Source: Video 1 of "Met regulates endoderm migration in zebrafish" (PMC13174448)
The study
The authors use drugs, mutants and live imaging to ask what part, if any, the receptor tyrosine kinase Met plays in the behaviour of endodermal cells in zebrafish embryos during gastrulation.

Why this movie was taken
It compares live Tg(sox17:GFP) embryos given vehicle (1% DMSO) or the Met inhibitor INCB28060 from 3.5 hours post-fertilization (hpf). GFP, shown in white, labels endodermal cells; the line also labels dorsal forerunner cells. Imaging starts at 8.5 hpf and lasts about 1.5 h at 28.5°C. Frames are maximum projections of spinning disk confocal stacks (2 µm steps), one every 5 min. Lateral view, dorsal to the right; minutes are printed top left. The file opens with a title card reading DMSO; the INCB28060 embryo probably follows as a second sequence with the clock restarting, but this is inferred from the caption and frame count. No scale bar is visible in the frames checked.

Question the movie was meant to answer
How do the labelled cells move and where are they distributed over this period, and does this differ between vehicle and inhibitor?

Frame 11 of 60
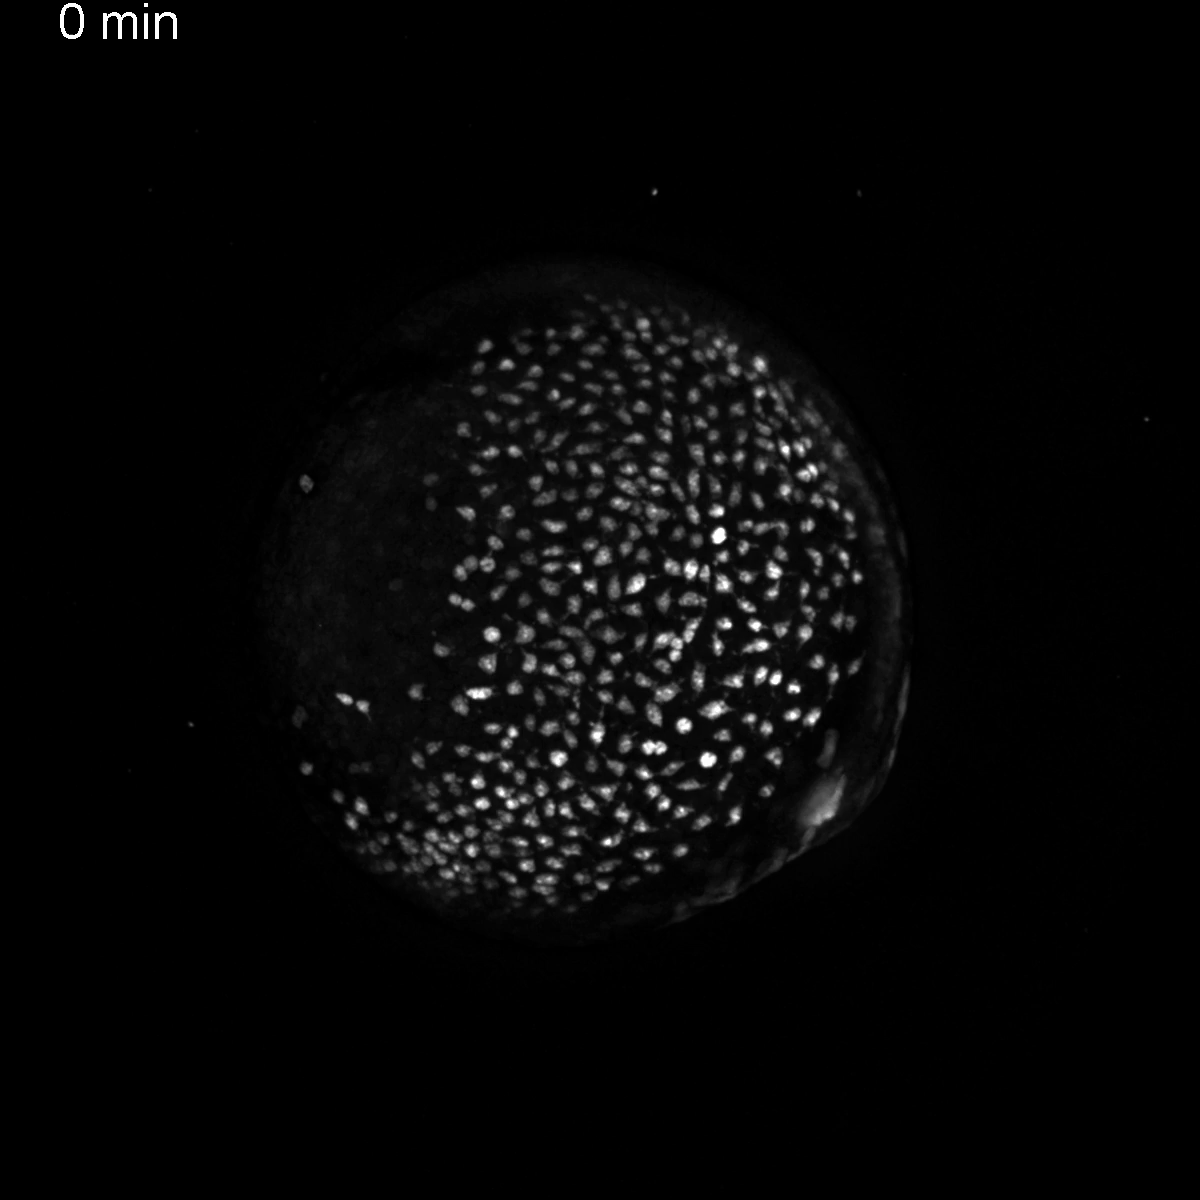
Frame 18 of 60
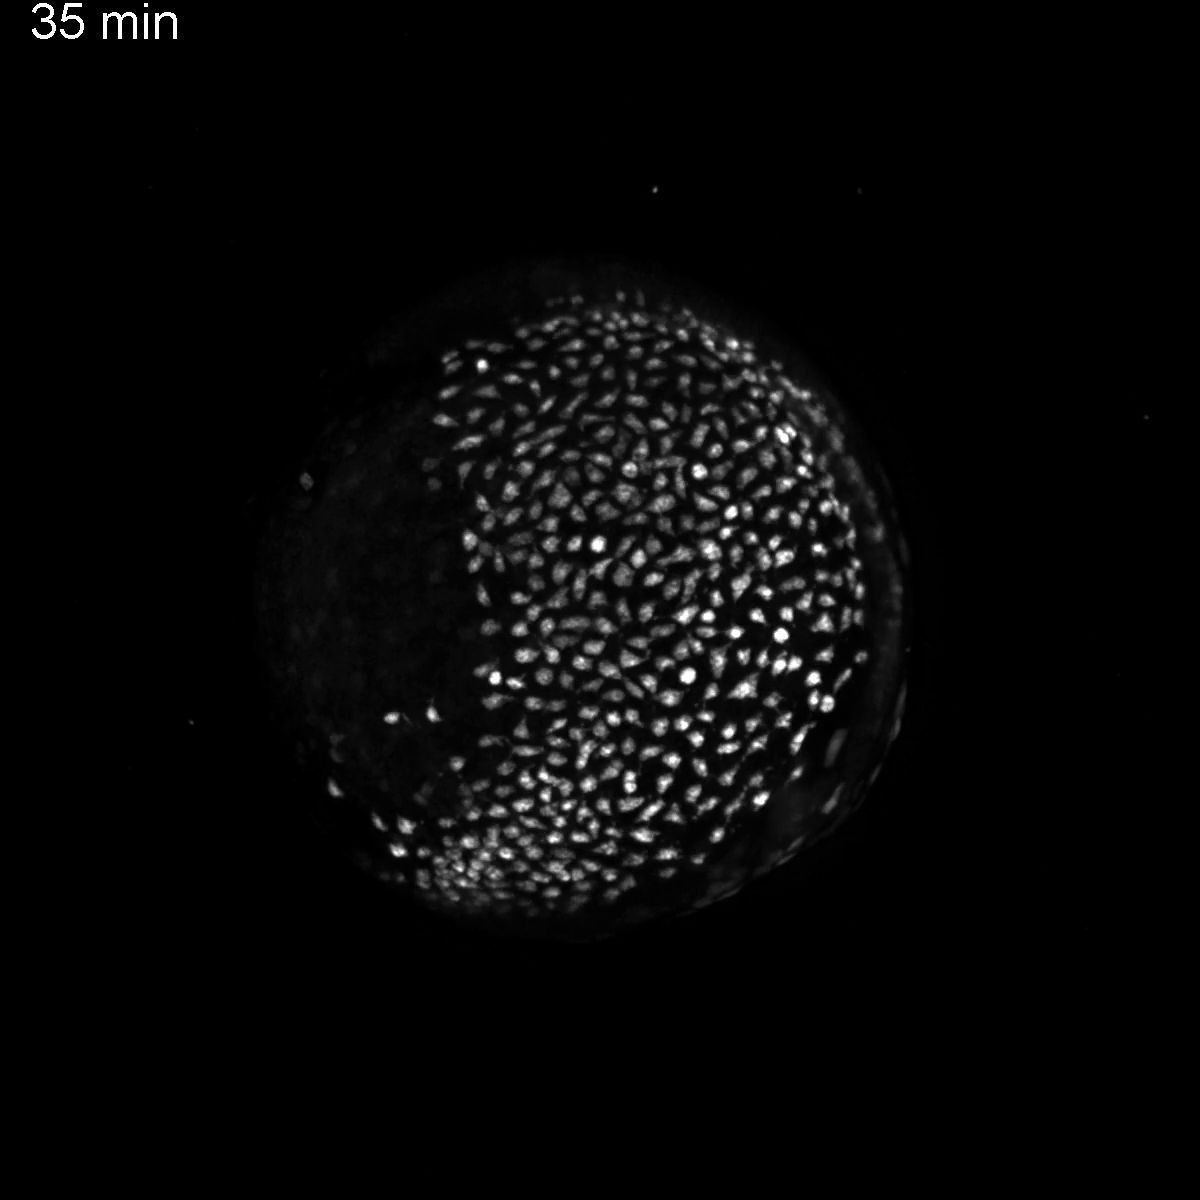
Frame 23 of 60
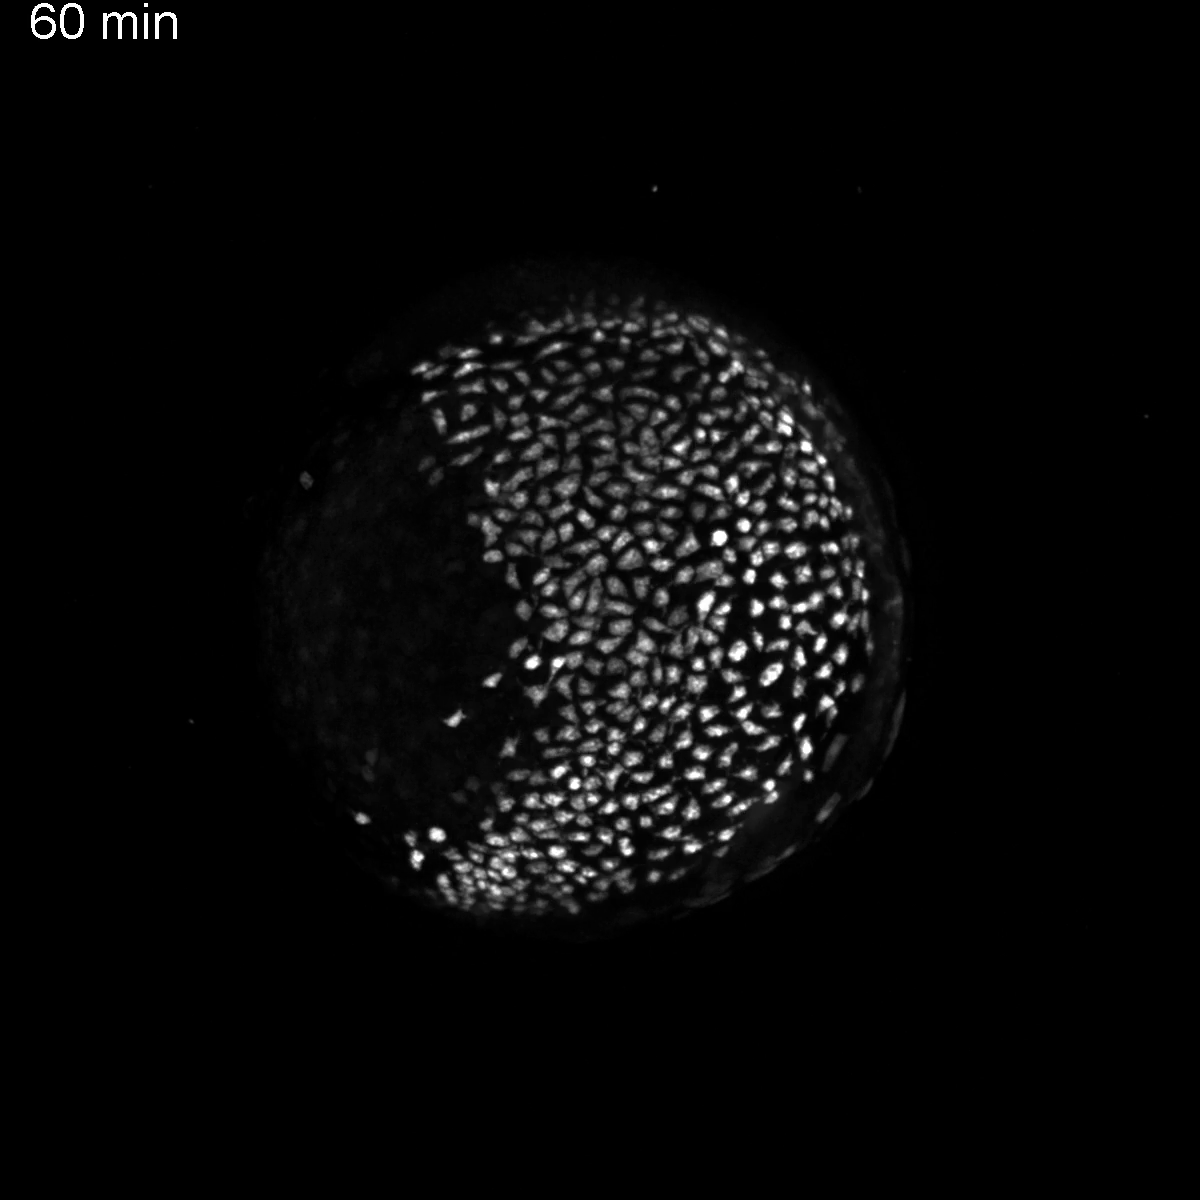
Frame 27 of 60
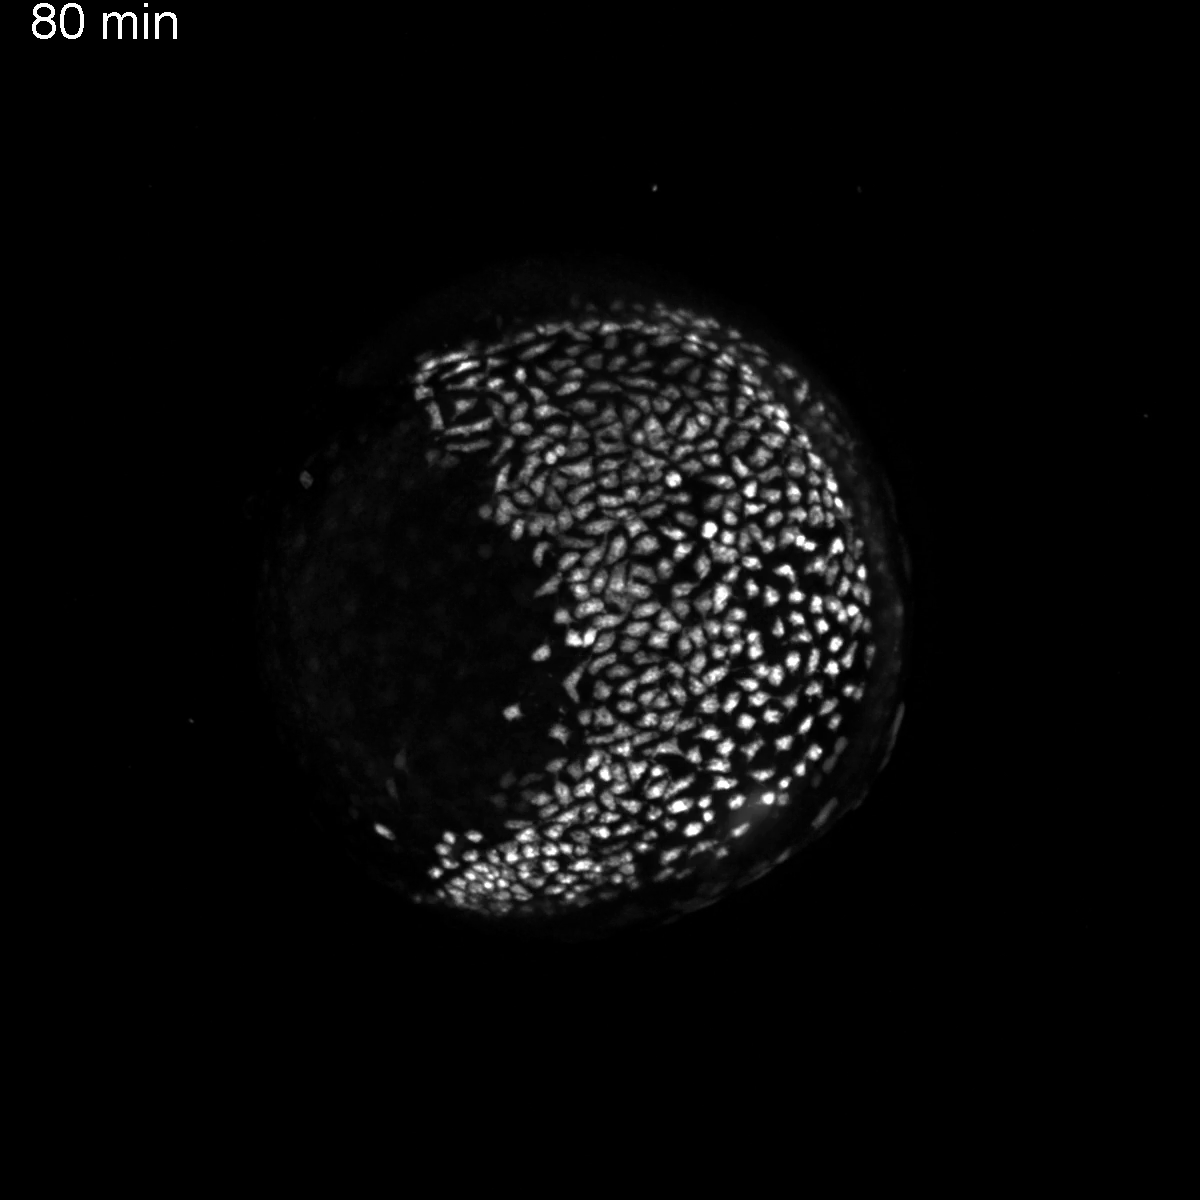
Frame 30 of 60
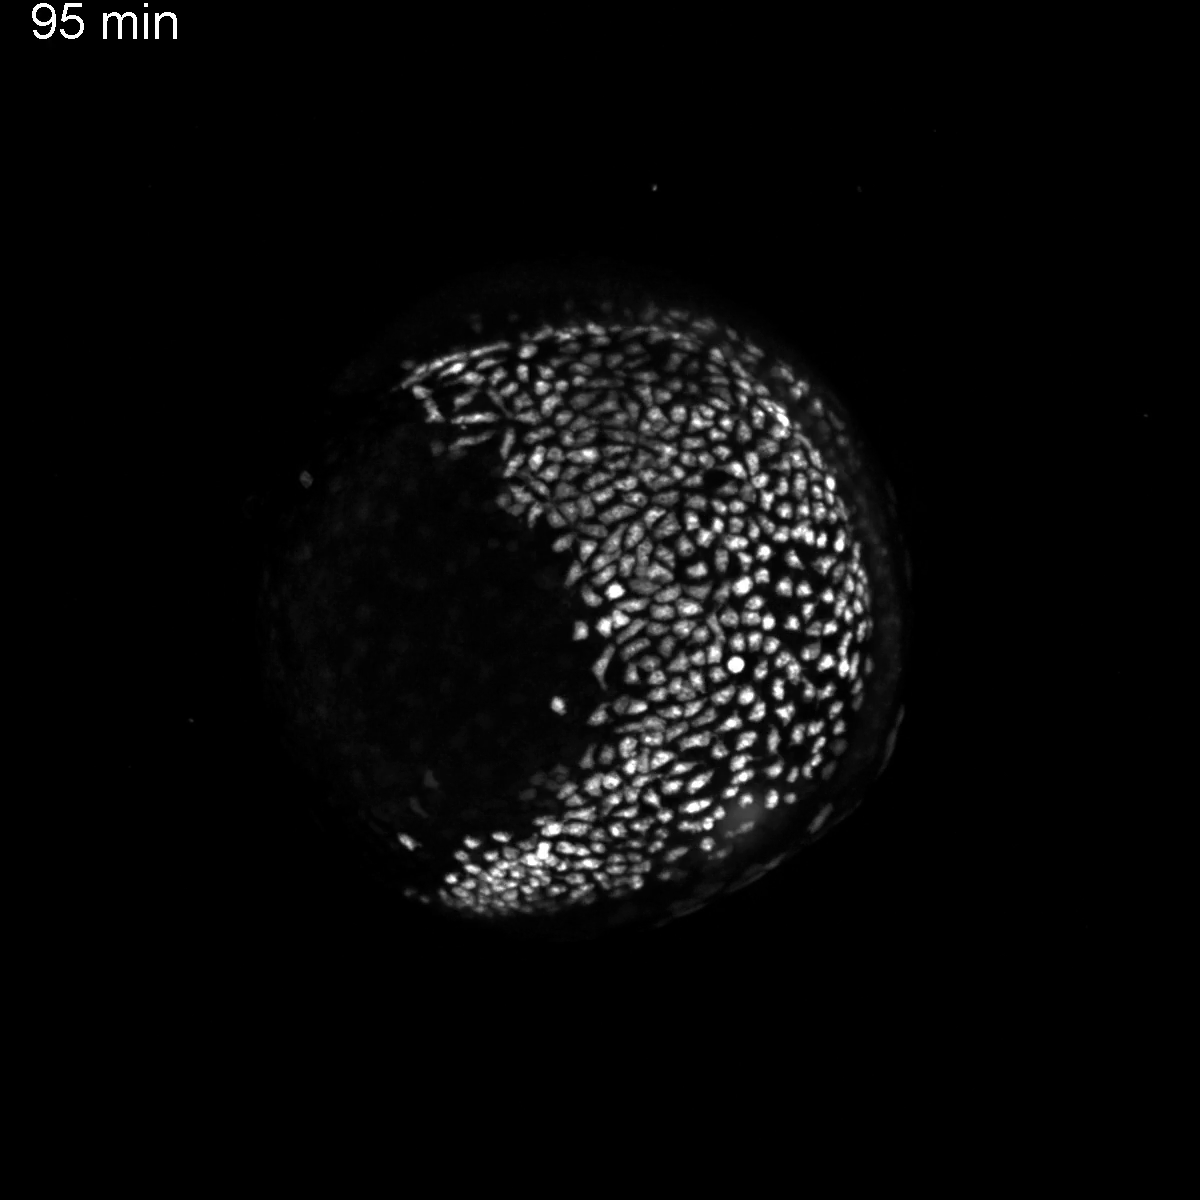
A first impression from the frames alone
Under Met inhibition, endoderm loses early directional persistence but not motility, then nearly catches up while still in the drug. Seen and measured in the notes: over the first 45 min, path lengths are equal, but net displacement is about 0.70 of path under inhibitor against 0.88 in vehicle. Over the last 45 min the values are 0.89 and 0.96, and dorsal drift becomes nearly equal by 80-95 min. Known from other work: endoderm switches from a random walk to directed convergence in mid-gastrulation. Inference: Met kinase activity may set the timing of that switch, or early persistence, rather than drive crawling or convergence. A 20-30 min younger stage, a more dorsal view or dimmer-label tracking error could give the same result with one embryo each.

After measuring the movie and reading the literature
Met-inhibited endoderm straightens as shared flow rises
In one zebrafish embryo with the receptor Met blocked, gut-forming cells crawl nearly as fast as in one control but on more crooked paths; in the lower half of the embryo the paths later straighten, mainly because the shared movement toward the back gets stronger, not because individual wandering stops.

What could not be tested comes first: embryos cannot be aligned by epiboly, each genotype has one embryo, and Met activity is not seen. One test also went against my wider reading: the fh533 mutants do not reliably show extra wandering.

Zebrafish endoderm first disperses almost at random, then streams dorsally. The reader saw a Met-inhibited embryo zigzag early and nearly recover later. Its vegetal numbers reproduce: net/path 0.88 in vehicle and 0.67 under inhibitor over 0-45 min, then 0.96 and 0.89 over 50-95 min (80-109 tracks each). Path is 8% shorter early and 14% later, and final dorsal drift is 84% of vehicle. The animal half does not catch up (0.68 against 0.91). Dimming, noise, jitter and coarser sampling do not create the gap.

Elsewhere, 4 of 4 met heterozygous or homozygous embryos start less persistent than their wild-type sibling and 4 of 4 rise to 0.92-0.94. The two hgfa mutants do not. But hgfa wild type overlaps the mild met embryos, fh533 heterozygote is worse than homozygote, and both met wild types start more converged. Stage therefore matters.

Net/path mixes shared flow with individual straying. Swapping the two between time windows separates them. In the inhibitor embryo, late flow with early wander already gives 0.85, while late wander with early flow gives 0.68. Flow contributes more of the rise in 4 of 5 met-reduced embryos and equally in one; several normal embryos behave the same way. Weaker flow also explains more of the early deficit than wander does (inhibitor flow with vehicle wander 0.72; vehicle flow with inhibitor wander 0.79). The catch-up is thus mainly a late rise in collective dorsal flow.

Extra straying is clear throughout in 3 of 5 embryos: inhibitor and both ucm124. Degrading the ucm124 wild-type images does not reproduce it. In fh533, degrading the wild type nearly does early, and the homozygote is below wild type late. The pooled p values (0.009, 0.017) are therefore only a lead.

The source paper already reports reduced persistence with nearly unchanged velocity for the inhibitor and three met alleles, absent in hgfa mutants, and states no epiboly delay. It averages over whole movies; I found no time course or flow/wander split in what I opened. The nearest other paper opened, PMC5679751, describes an early endodermal random walk and a Cxcr4a-dependent tether. New here is a small, single-embryo dissection; a delayed stage remains a live rival. Applying the split to all the authors' tracks, aligned by epiboly, would decide.

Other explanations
1) Younger stage or slower embryo, about 35-40%. For: flow explains more of the early deficit than wander; the inhibitor embryo reaches the vehicle's starting ratio and drift 30-50 min later; both met wild-type siblings start visibly more converged than their mutants; hgfa +/+ starts at 0.85, overlapping mild met embryos; fh533 +/- is worse than -/-. Against: blastopore and forerunner position look comparably advanced (qualitative and in rolled views); the paper states no epiboly delay in treated embryos, though I saw no plot of it; inhibitor wander is higher than vehicle at matched drift. 2) Mounting: the inhibitor embryo is rolled toward dorsal; cannot be excluded for drift and for the vegetal/animal difference. 3) Dim-label tracking error, under 10% for persistence in vehicle/inhibitor and for ucm124 wander (wild type degraded: 4.42 to 4.62 early, 4.63 to 4.79 late, against 5.7-6.7 in mutants); it is enough to explain the fh533 early wander excess. 4) Ratio ceiling: real, explains part of the shrinking gap. 5) Off-target drug effect: unlikely to be the sole cause of reduced persistence because mutants repeat it; untested for wander. 6) Drug fading: not needed, since mutants rise too.

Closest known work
PMC13174448 (opened, source): same loss of persistence at near-normal velocity in more embryos and three alleles; left over as new here is only the time course and the flow/wander split in single embryos. PMC5679751 (opened, passages; Toddler/Cxcr4a): nearest other paper; wild-type endoderm initially undergoes a random walk, and Cxcr4a-dependent tethering to mesoderm restrains it, loss giving excess animal-pole migration. Same theme of receptor loss freeing endoderm; different receptor and readout, no late flow-driven recovery in the passages read. Pezeron 2008, Woo 2012, Mizoguchi 2008 and Chang 2025 are known only as cited in the source, not opened; one attempted id was not in the open collection. Abstracts only: PMC8961633 (mcm5 overexpression delays endoderm via Cxcr4a-itgb1b), PMC6023614 (pitx2c and late mesendoderm persistence).

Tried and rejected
Rejected as sole cause of the vehicle/inhibitor persistence gap: localisation noise, dimness, 5-min sampling, foreshortening. Pooled wander test, 5 met-reduced versus 6 met-normal embryos: 1.26-fold early (p=0.009), 1.31-fold late (p=0.017) at 10-min lag; kept only as a lead because grouping was post hoc, movie and genotype are confounded (three of the normal embryos are hgfa), and fh533 fails within its own movie. Matching for spacing kept the pooled excess in three of four bins, not the sparsest (p=0.177); matching for drift kept it in four of four. Late 30-min persistence did not differ between groups (p=0.126; early p=0.030). 'Wander does not fall' is not general: early to late it falls 7-8% in inhibitor and ucm124 +/-, 0% in fh533 +/-, but 15-18% in both homozygotes, like normal embryos. Automatic circle fits were unreliable and replaced; first tracking run returned no output; epiboly staging from rolled views abandoned.

